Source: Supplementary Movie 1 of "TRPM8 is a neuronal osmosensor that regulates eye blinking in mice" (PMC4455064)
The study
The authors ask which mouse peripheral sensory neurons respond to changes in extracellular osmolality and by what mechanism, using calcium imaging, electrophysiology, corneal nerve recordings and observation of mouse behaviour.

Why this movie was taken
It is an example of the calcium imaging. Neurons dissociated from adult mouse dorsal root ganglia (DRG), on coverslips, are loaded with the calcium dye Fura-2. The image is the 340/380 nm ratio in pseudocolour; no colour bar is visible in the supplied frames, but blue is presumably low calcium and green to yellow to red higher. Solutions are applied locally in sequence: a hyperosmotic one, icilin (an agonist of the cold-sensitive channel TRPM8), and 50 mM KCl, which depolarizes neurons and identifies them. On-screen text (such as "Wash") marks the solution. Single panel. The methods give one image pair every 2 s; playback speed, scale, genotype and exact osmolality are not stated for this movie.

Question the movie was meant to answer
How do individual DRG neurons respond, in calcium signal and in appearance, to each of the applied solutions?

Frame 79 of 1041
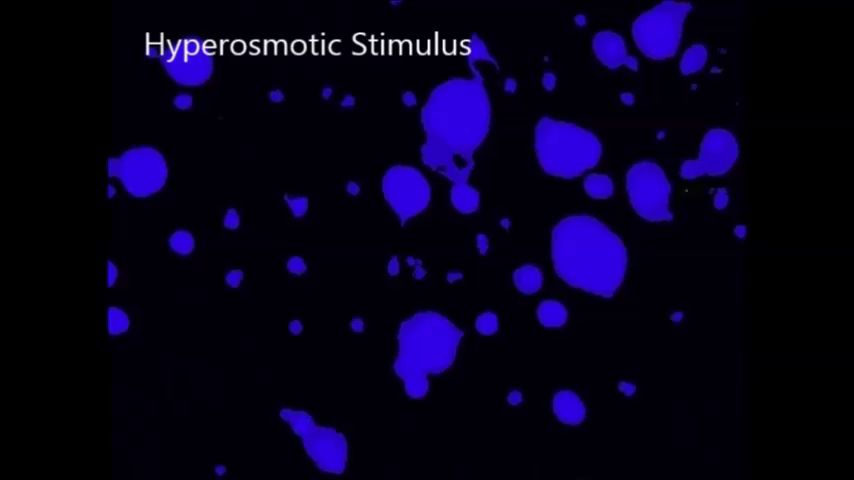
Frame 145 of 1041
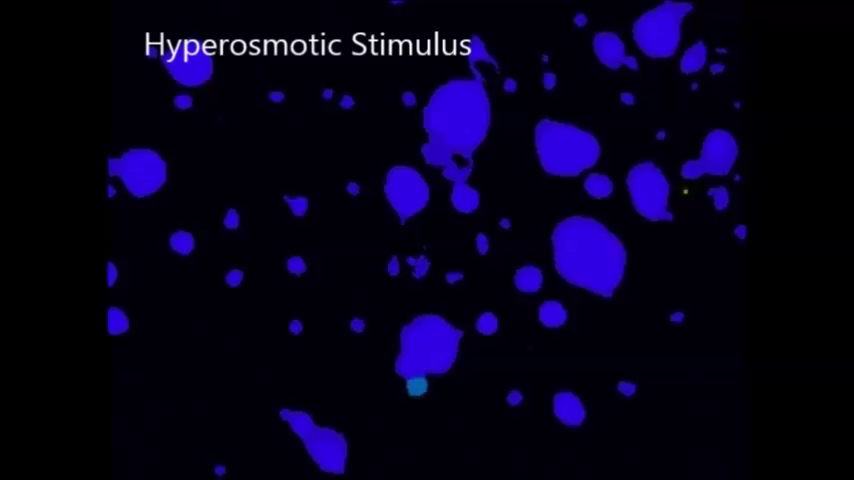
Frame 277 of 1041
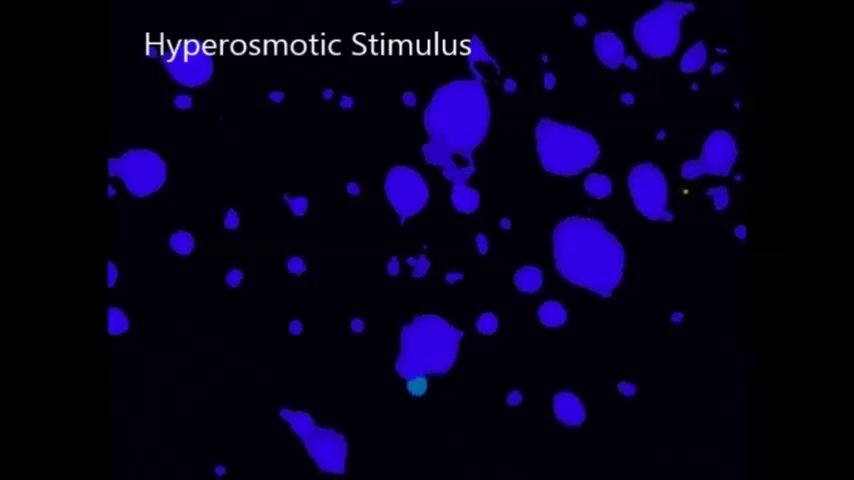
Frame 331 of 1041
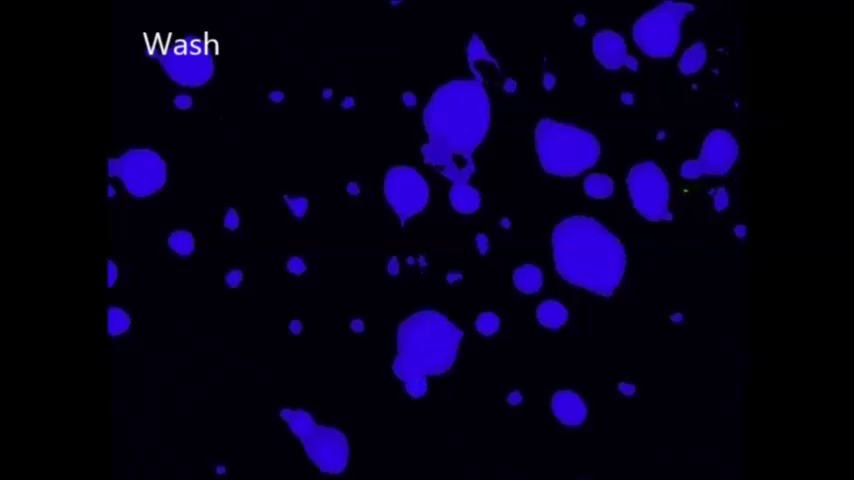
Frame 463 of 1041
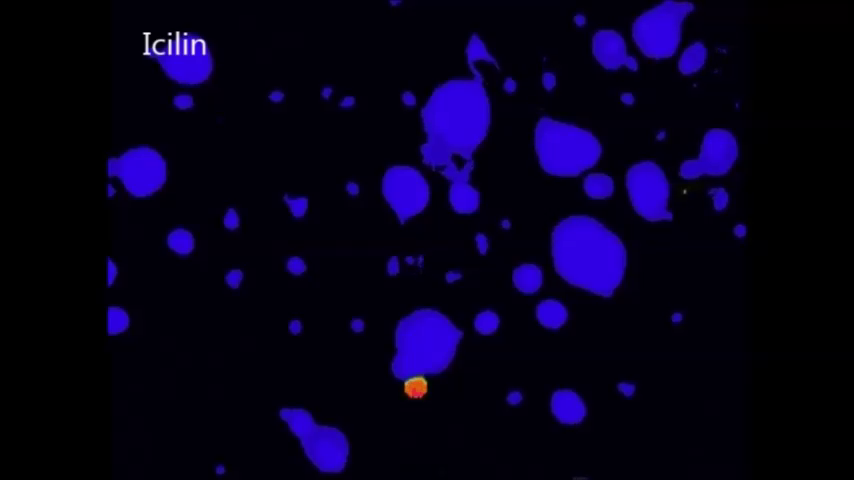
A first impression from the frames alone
The only cell with a clear calcium response to hyperosmotic fluid is also the only icilin responder. Seen: one small soma raises its Fura-2 ratio in hyperosmotic fluid (from about 133) and much more strongly in icilin (from about 403). The other KCl-responsive neurons show no clear response to either, although the measured ones shrink similarly. Established: icilin activates TRPM8, and can also activate TRPA1. Inference: osmotic sensitivity may belong to the cold-sensing class, either through TRPM8 itself or through a co-expressed pathway. The overlap is unlikely to be chance, but it rests on one cell, and rises below the display floor would be missed.

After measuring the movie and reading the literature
Salt-sensing neuron is the cold-sensing one: already reported
In one field of mouse sensory neurons, only 1 of 24 potassium-responsive cells or clusters contained a cell whose calcium visibly rose in over-concentrated fluid, and that same cell was the only one that visibly reacted to a cooling chemical, which is what the paper made the movie to show.

The mechanism cannot be tested in this movie: there is no TRPM8 blocker or knockout, no raw ratio, and the only other movie shows blinking. What can be tested is the overlap in one field.

The overlap is there. Of 24 KCl-responsive regions, a few of them touching cells, 1 coloured in hyperosmotic fluid and 1 in icilin, and it was the same soma; the other 23 had no coloured pixels in either solution, and none of the 24 had any at baseline. The soma leaves the lowest display colour at about frame 133, is blue-green by 179, fades slowly while the stimulus is on, and is near the floor by 307 in wash. In icilin it departs between frames 399 and 403 and is red to magenta by 415-445. Eleven other traced neurons shrank to about 80-88% of their area without changing colour, so shrinkage alone does not produce the signal. The responder shrank more, to 68-78%, but it touches a neighbour and its outline depends on colour, so I do not claim a difference. The lowest colour is clipped: 'only' means 'only above the floor'.

The reading that osmotic sensitivity goes with TRPM8 is supported by the paper's populations, not by this cell. Most hyperosmotic responders respond to icilin (56/81 DRG, 30/35 trigeminal). AMTB nearly abolished the response in 62/81 DRG neurons, knockouts nearly lack it (4/1,453 DRG, 0/460 trigeminal), and TRPM8 confers it on CHO cells. Some counts go the other way: 25/81 DRG responders were not icilin-responsive, some icilin-responsive neurons had no counted osmotic response, 19/81 resisted AMTB, and 6/531 reporter-negative neurons responded. A second pathway in a minority of neurons is therefore possible. TRPA1 is the main named rival; the knockout, the AITC results and nearly flat TRPA1-CHO responses argue against it.

A chance match would be about 4% if the two traits were independent, but the authors selected this field as an example, so that number carries little weight.

None of this is new. The caption says 'Note the selective activation by the hyperosmotic stimulus of an icilin-sensitive neuron', and Fig. 1 plots the same sequence in single cells. Figures 2-5 and Supplementary Figs 1-2 were also viewed. A later paper that I opened in part, PMC7352406, treats osmotic activation of TRPM8 as established. The observation is real, correctly read, and the stated point of the movie, so it scores low.

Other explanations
TRPA1: icilin can activate it (established knowledge), and the paper cites an earlier report that TRPA1-expressing neurons respond to hyperosmotic stimulation. Against: near loss in Trpm8-/- neurons, essentially flat TRPA1-CHO responses up to about 467 mOsm (a slight rise at the highest point), and no clear correlation with AITC responses. No TRPA1 blocker was seen in the parts read. About 0.03. 
Another co-expressed osmotic pathway: for, the icilin-negative and antagonist-resistant minorities above; against, near absence in knockouts. About 0.03. 
Dye concentration by shrinkage: against, traced neighbours shrink with no visible hue change and Fura-2 is ratiometric. Under 0.01. 
Chance: if the two responses were independent with one of each in about 24, coincidence would be about 4% (inference), but that figure has little weight because the authors chose this field as an example of the overlap. The population counts, not this cell, rule chance out. 
Display clipping hiding other responders: cannot be excluded; it limits 'only' but does not remove the overlap in this cell.

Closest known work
PMC4455064 (opened; the source): same movie, same observation and conclusion, plus population counts, blockers and knockout. Nothing is left as new. PMC7352406 (opened in part): states TRPM8 is activated by osmolality increases and cites the source; it differs in studying protein kinase C modulation. PMC10301734 (not opened; abstract opening): review listing osmolality rises among TRPM8 activators.

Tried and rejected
More responders: 0 of the other 23 regions in either solution, with KCl as positive control. Delay from shrinkage to visible calcium: rejected because the floor hides the early rise and Fig. 1i shows the ratio following volume closely. Stronger shrinkage of the responder (68-78% against about 80-88%): seen at all three thresholds but not secure, since it is confounded by colour and a touching neighbour. Specks near (684,190): too small to be cells. First field-wide mask and the a check mask: replaced by; a check returned no output.

